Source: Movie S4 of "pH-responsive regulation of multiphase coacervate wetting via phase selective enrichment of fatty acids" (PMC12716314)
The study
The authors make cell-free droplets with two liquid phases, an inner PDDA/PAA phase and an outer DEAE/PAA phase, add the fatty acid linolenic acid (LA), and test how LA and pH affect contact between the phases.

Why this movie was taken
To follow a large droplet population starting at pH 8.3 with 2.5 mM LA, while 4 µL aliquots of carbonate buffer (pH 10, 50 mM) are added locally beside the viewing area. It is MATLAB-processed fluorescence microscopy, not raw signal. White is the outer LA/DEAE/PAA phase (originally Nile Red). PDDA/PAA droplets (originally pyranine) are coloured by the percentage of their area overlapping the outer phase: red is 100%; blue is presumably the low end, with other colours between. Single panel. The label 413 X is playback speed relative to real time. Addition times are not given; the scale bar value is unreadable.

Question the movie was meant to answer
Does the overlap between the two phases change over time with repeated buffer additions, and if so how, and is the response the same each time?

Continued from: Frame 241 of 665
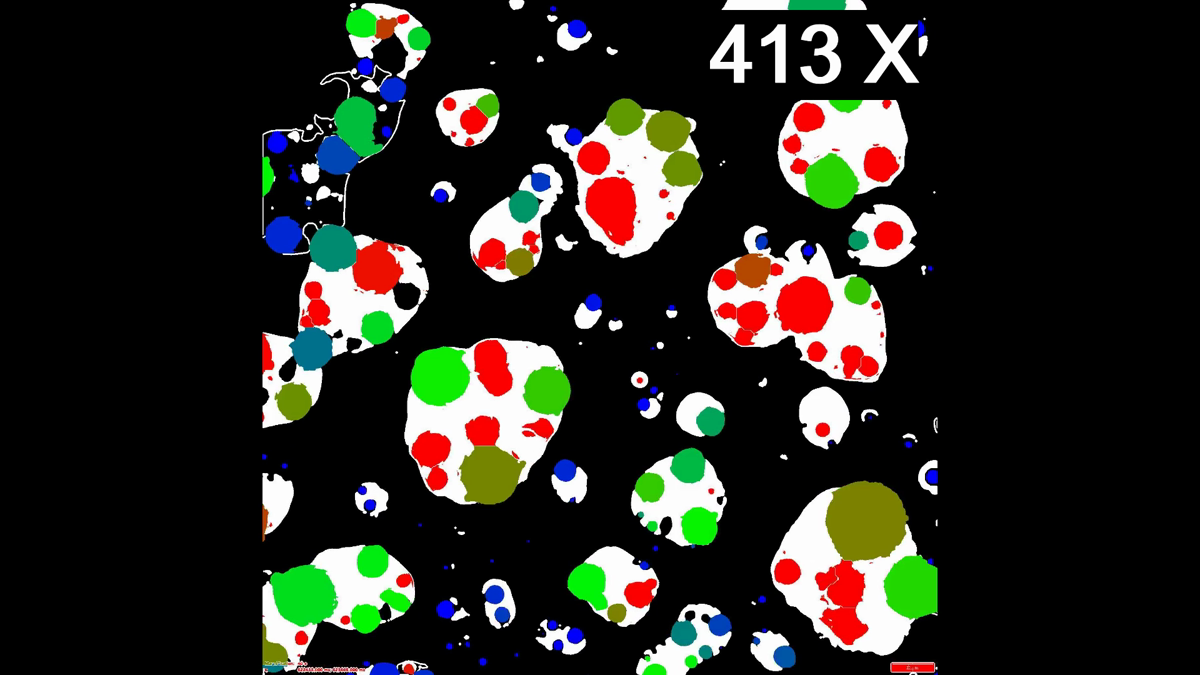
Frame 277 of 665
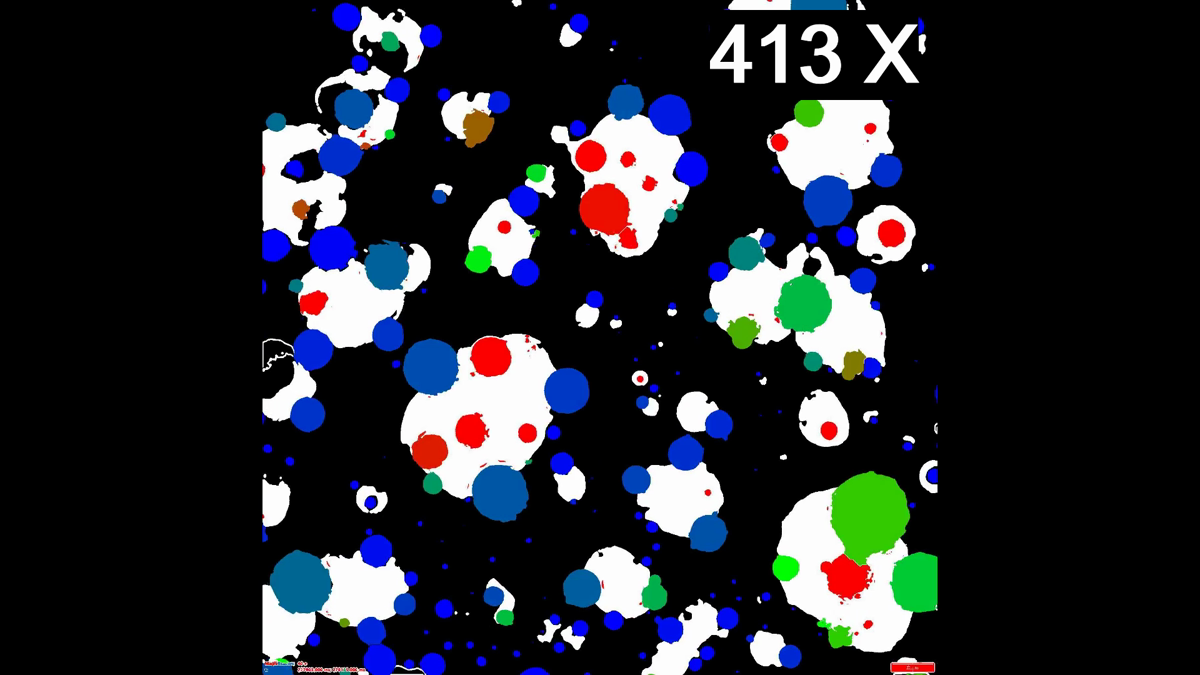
The third re-engulfment peaks, holds briefly, then reverses sharply. The LA/DEAE/PAA phase first spreads further, covering even the largest rim droplet of the biggest central cluster; the left chain stays mixed. The clock then restarts. Engulfment persists for the first three-quarters of a minute of the new recording, and PDDA/PAA loses contact across the whole field by the next image, more slowly afterwards, leaving mostly exposed but attached rim droplets. This timing fits another base addition.

Small, isolated PDDA/PAA droplets in the solution between clusters roughly double to triple in detected number as the expulsion takes hold. Fresh condensation, shedding from opened cores and drift into focus are all possible. Alkali could free PAA from DEAE, letting it recondense with PDDA, but many tiny droplets were already faintly present in the companion fluorescence view, so brighter detection also contributes.

The large lower-right cluster opens later; its large upper core still has intermediate overlap, perhaps because thick outer phase must drain. The brief near-zero reading across that cluster, inside a hollow outline, was a thresholding error. Some interior cores remain covered, so the cycle recurs without every droplet following it equally.

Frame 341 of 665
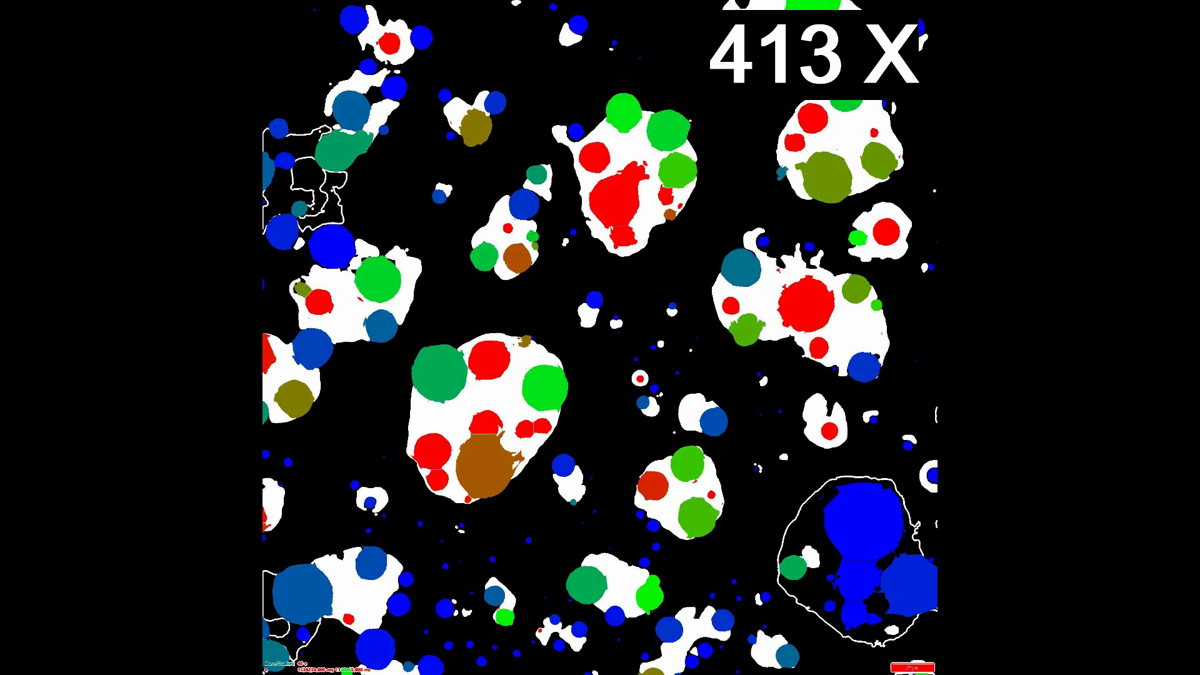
The LA/DEAE/PAA phase re-engulfs its PDDA/PAA droplets for a fourth time, within one uninterrupted recording. Expulsion first runs on slowly, opening a large covered core in the upper middle cluster and stripping coverage from the bridging droplet of the branched right-hand cluster. These two then regain overlap before most nearly bare rim droplets, and the bridge becomes fully covered. Outer phase probably closes more easily over a core that kept broad contact, as I proposed earlier.

Coverage next rises over several minutes, then more slowly. The right-hand clusters lead by about a minute and the large lower-right one becomes mostly covered, while much of the left chain lags. Since no restart or step accompanies this gradual rise, it fits pH recovery by CO2 uptake and dilution, with base probably lingering on the left. The closing near-zero reading at the lower right lies inside a hollow outline and is false; similar outlines make parts of the left unreliable.

Tiny PDDA/PAA droplets persist in the solution, so renewed engulfment does not visibly dissolve them, and many small pairs stay exposed. The largest rim droplets remain only partly covered, so the switch repeats without resetting every droplet equally.

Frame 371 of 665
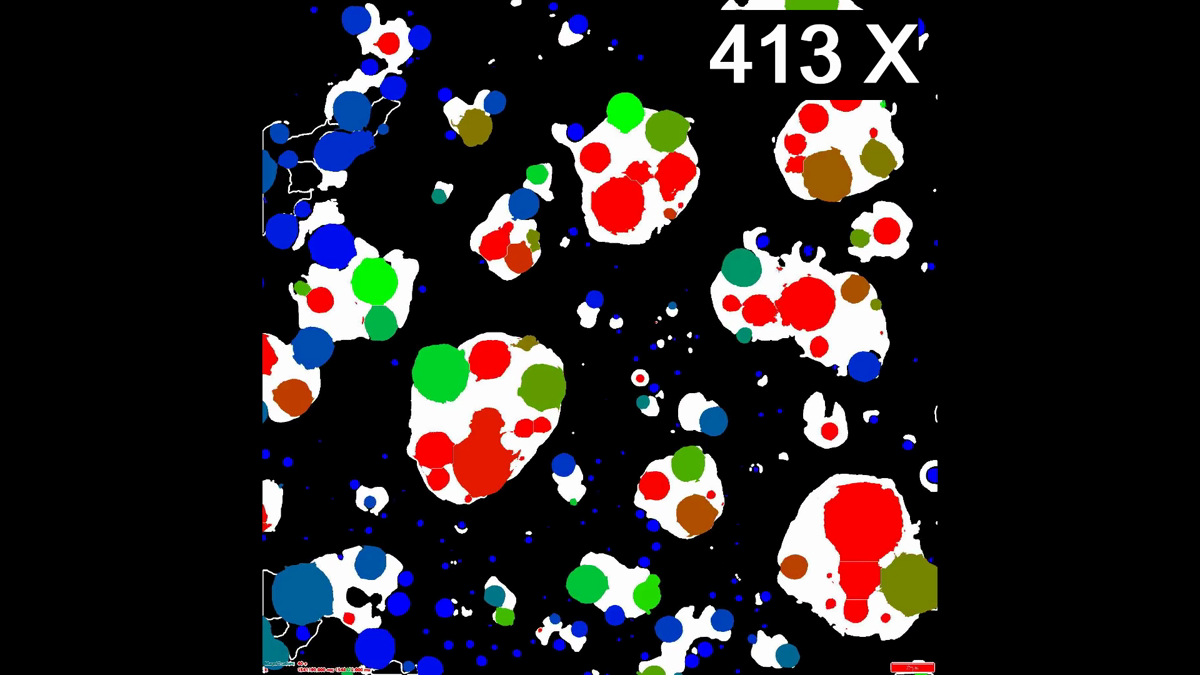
The fourth re-engulfment runs to a plateau. The LA/DEAE/PAA phase gains PDDA/PAA contact mainly in the first half, then coverage barely changes, so the interfacial tensions have probably settled near a new balance. Some rim droplets pass fully inside: one in the small elongated cluster and another on the branched right-hand cluster, where a small, partly covered droplet stays at the edge. In the upper middle cluster the right-hand rim droplet is covered late, while the large irregular core rounds up.

Most large rim droplets stop at intermediate overlap, as expected for stable partial wetting, though slow spreading is possible. Near the end, the largest partly covered droplet at the lower right slips back slightly while others still gain; this may be noise or early weakening.

Much of the left chain remains poorly covered; its brief higher readings accompanied filling of the hollow outlines. Tiny outer-phase droplets become more visible in the solution, perhaps newly condensed or crossing the detection threshold.

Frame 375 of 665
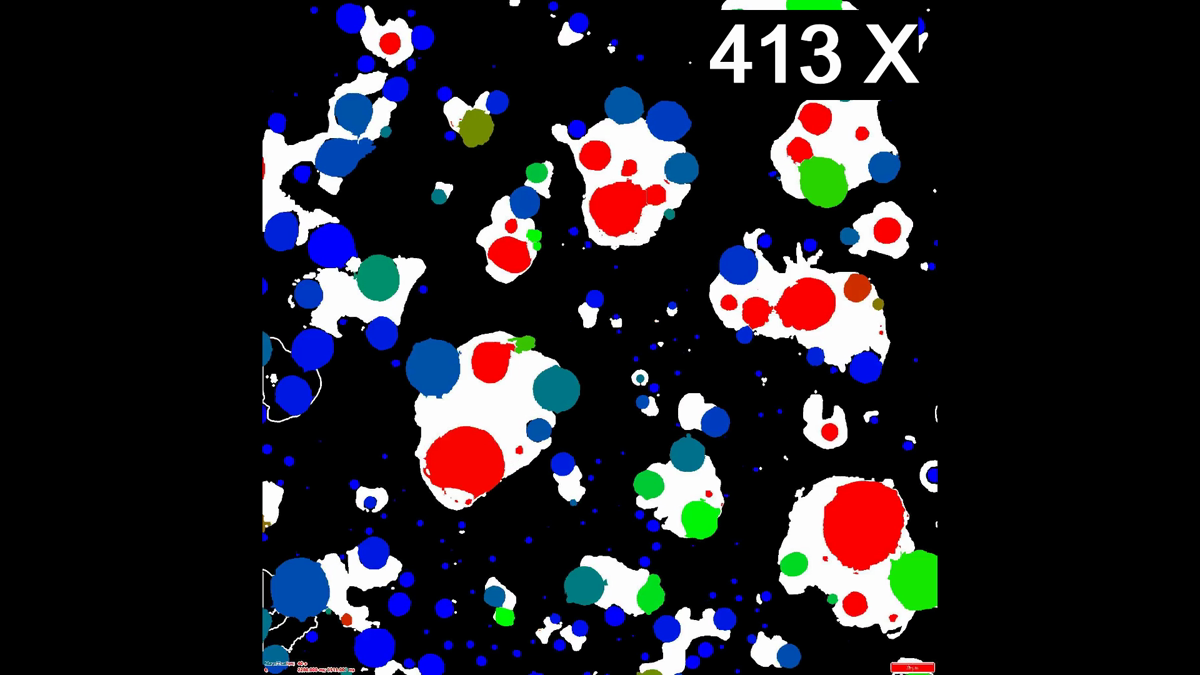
The LA/DEAE/PAA phase has expelled many of its PDDA/PAA droplets for a fifth time, ending the plateau. Large rim droplets of the biggest central and upper middle clusters stand at low instead of intermediate overlap but stay attached, while some formerly covered cores are exposed on the branched right-hand cluster and the left chain. The clock restarts between the two views, so an unrecorded pause hides how fast this happened.

Cores still inside have rounded up. Two touching cores in the small elongated cluster have become one smooth droplet, and the companion fluorescence view shows that the irregular cores at the base of the largest central cluster are now one large sphere, so fusion occurred during the pause. The lower-right core is also more compact. A rise in tension between the two coacervates would favour both rounding and dewetting; lower viscosity might help.

A base addition during the pause is the likeliest cause, since base dewets this system, but its timing and the order of the flanks cannot be recovered. The largest lower-right core is still fully covered and its neighbour at the field edge holds intermediate overlap, so this cluster lags. The low readings inside the left hollow outline are unreliable.

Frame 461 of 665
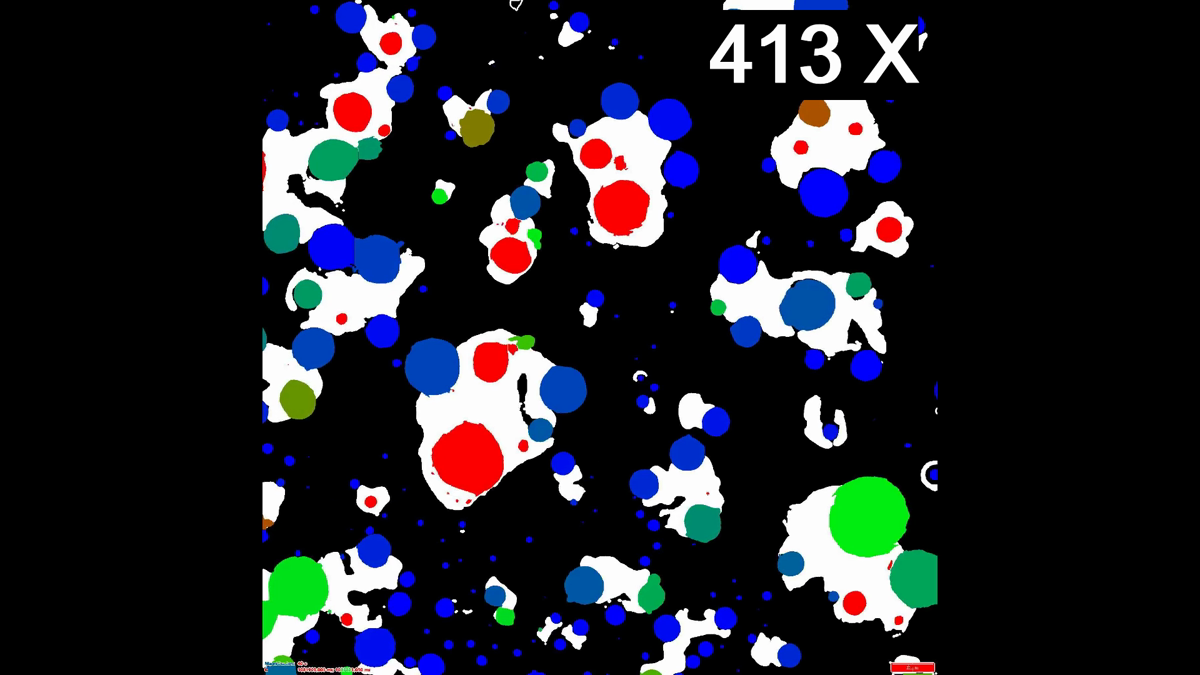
The fifth expulsion completes mainly on the right. PDDA/PAA rim droplets of the central clusters were already poorly covered and barely change, whereas right-hand clusters lose LA/DEAE/PAA contact over several minutes. A large rim droplet at the upper right falls from intermediate overlap to almost none. The large lower-right core drops from full to about half coverage as it shifts slightly outward, then levels off, perhaps slowed by a broad contact or thick outer phase. In the branched cluster, the covered chain persists for about five minutes before its small cores leave for the rim. Touching cores in the upper middle cluster merge into one round droplet.

The LA/DEAE/PAA phase then becomes notched. The big core of the branched cluster switches to low overlap just as a gap opens beside it, but it does not move, so that loss is probably a threshold effect. The late gap in the largest central cluster is similarly doubtful: the companion fluorescence view shows a persistent dim region there, perhaps a vacuole or thin outer phase.

Several left-chain droplets appear to gain overlap. Part of this is false, because hollow outlines filled in, but slower gains elsewhere could reflect local recovery. Exposure is therefore not uniform, and many deep cores remain covered.

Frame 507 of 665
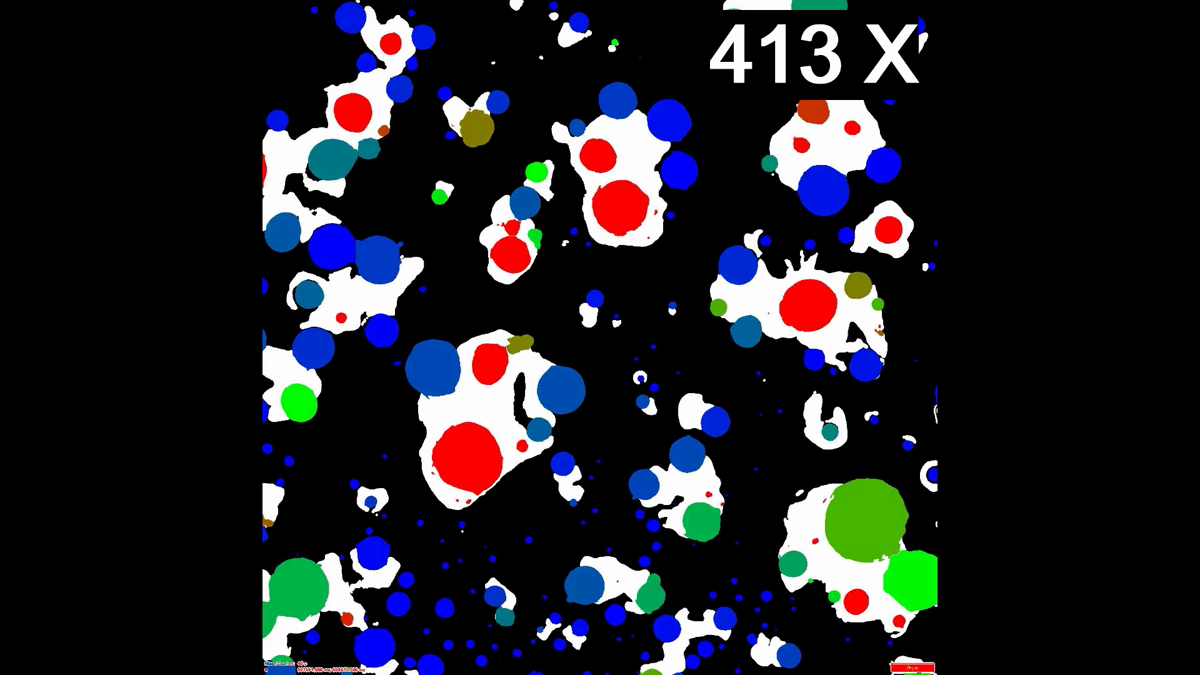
The LA/DEAE/PAA phase shows, at most, a weak and local fifth re-engulfment. The clearest case is the large lower-right PDDA/PAA droplet: its overlap climbs from about half to nearly three-quarters while it settles slightly back toward the outer phase, then slips. Its neighbour at the field edge follows. Most large rim droplets elsewhere stay exposed. This fits slow, partial pH recovery at the right, although a small change in signal could contribute.

The central gain is doubtful. In the companion fluorescence view, the central droplets hardly move while the Nile Red signal of the whole view, including the solution, brightens and fades; central overlap rises and falls with it. The recording also restarts brighter near the beginning of the interval. Unlike most earlier restarts, no expulsion follows, perhaps because the droplets were already dewetted or the outer phase no longer responds.

Gaps in the central and branched clusters close and reopen in the processed signal. The central one stays dim in the companion view even when it reads as filled, so its changes are probably thresholding, perhaps over a vacuole. The branched cluster's large core jumps from low to full overlap at the restart without moving, so its earlier low score was probably false. The lower-right cluster's brief hollow outline is also false.

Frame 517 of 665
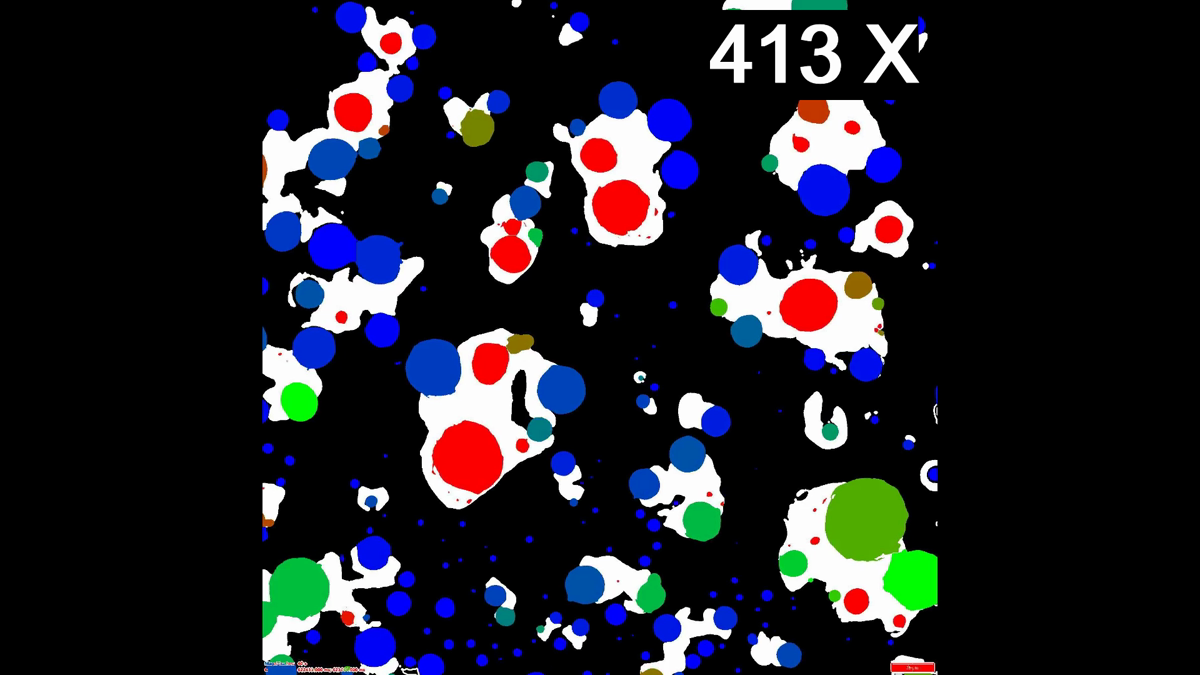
The local gain at the lower right now holds over about two minutes. The large PDDA/PAA rim droplets there keep or very slightly increase their LA/DEAE/PAA contact, as do some on the branched cluster, suggesting that wetting tensions there still slightly favour contact. In the largest central cluster, the big rim droplets remain mostly exposed and lose only a little.

PDDA/PAA loses contact mainly on the left and upper middle. A small isolated pair opens steadily, the upper droplet of the elongated cluster drops late, and the oval bridge in the left chain ends less covered. This split fits a solution that remains slightly more alkaline on the left, with small pairs probably responding sooner because they have little outer phase to move. Slow local relaxation could also contribute, and a fading Nile Red signal in the companion view could lower some scores.

The left chain's sudden hollow outlines and low readings are false: its outer phase soon reads as filled, deep cores as covered and the large lower-left droplet as slightly above its earlier overlap.

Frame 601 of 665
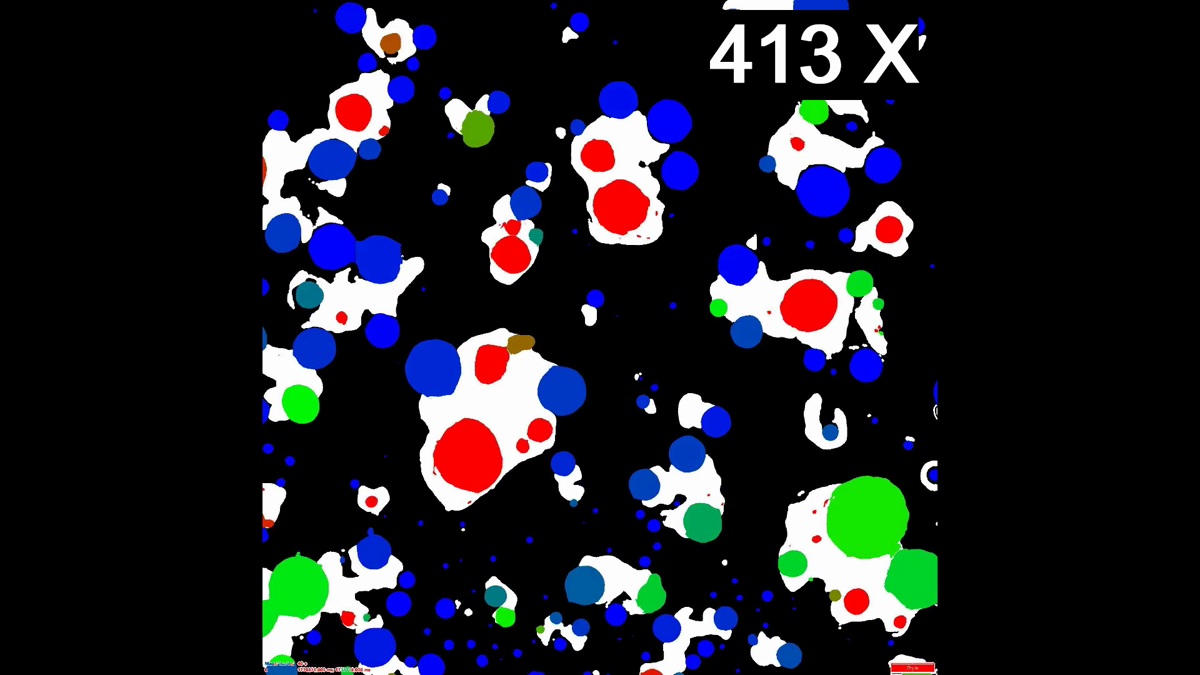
The mostly exposed state persists for about 19 minutes, without another field-wide switch. After a brief further gain, the large lower-right PDDA/PAA droplet gradually loses LA/DEAE/PAA contact and moves slightly outward again, as does the top droplet of the elongated cluster; all stay attached. The big rim droplets of the central cluster slip only a little, and the Nile Red signal fades over the same period in the companion view, so part of these losses may be thresholding. The population does not return to broad wetting, although recovery by CO2 uptake would be expected to restore it. Lingering base, lost LA or a stiffening outer phase could explain this.

Exceptions are local: the small lower pair gains overlap, and the large lower-left droplet ends higher after fluctuating. The outer phase opens gaps in the upper-right and branched clusters beside adjacent cores. In the central cluster, however, a gap closes abruptly and the small droplet beside it reads as covered almost without moving. The companion view shows no matching rearrangement, so this is probably a threshold change. The brief hollow outline on the left is false.

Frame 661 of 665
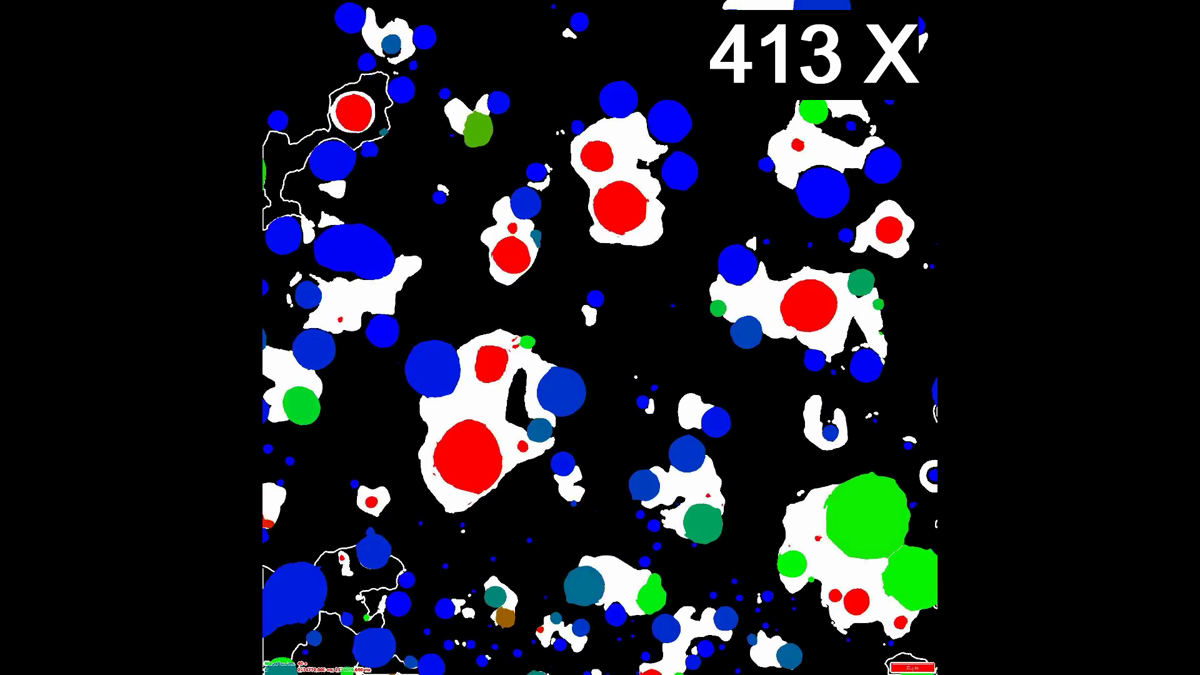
The system ends in a mixed, mostly exposed state, with no further field-wide switch. PDDA/PAA droplets on the left mostly lose LA/DEAE/PAA contact, and the core in the uppermost left body opens steadily from near-complete to low overlap. At the lower right, the largest rim droplet now holds steady at about half coverage and its neighbour at the field edge gains slightly, so the loss there has stopped. The split could reflect a lingering pH difference, but local differences in wetting or outer-phase supply could also sustain it.

Two exposed PDDA/PAA droplets in the left chain fuse: the neck between them fills from one image to the next, and the merged oval then rounds slowly. The cores therefore remain fluid late in the experiment.

The central gap reopens and the adjacent droplet again reads as poorly covered almost in place, without a matching change in the companion fluorescence view, so thresholding is likely. Brief losses in the branched and upper middle cores, and the hollow left outlines, are false. Overall, contact switched repeatedly and reversibly, but broad wetting did not return after the last expulsion.

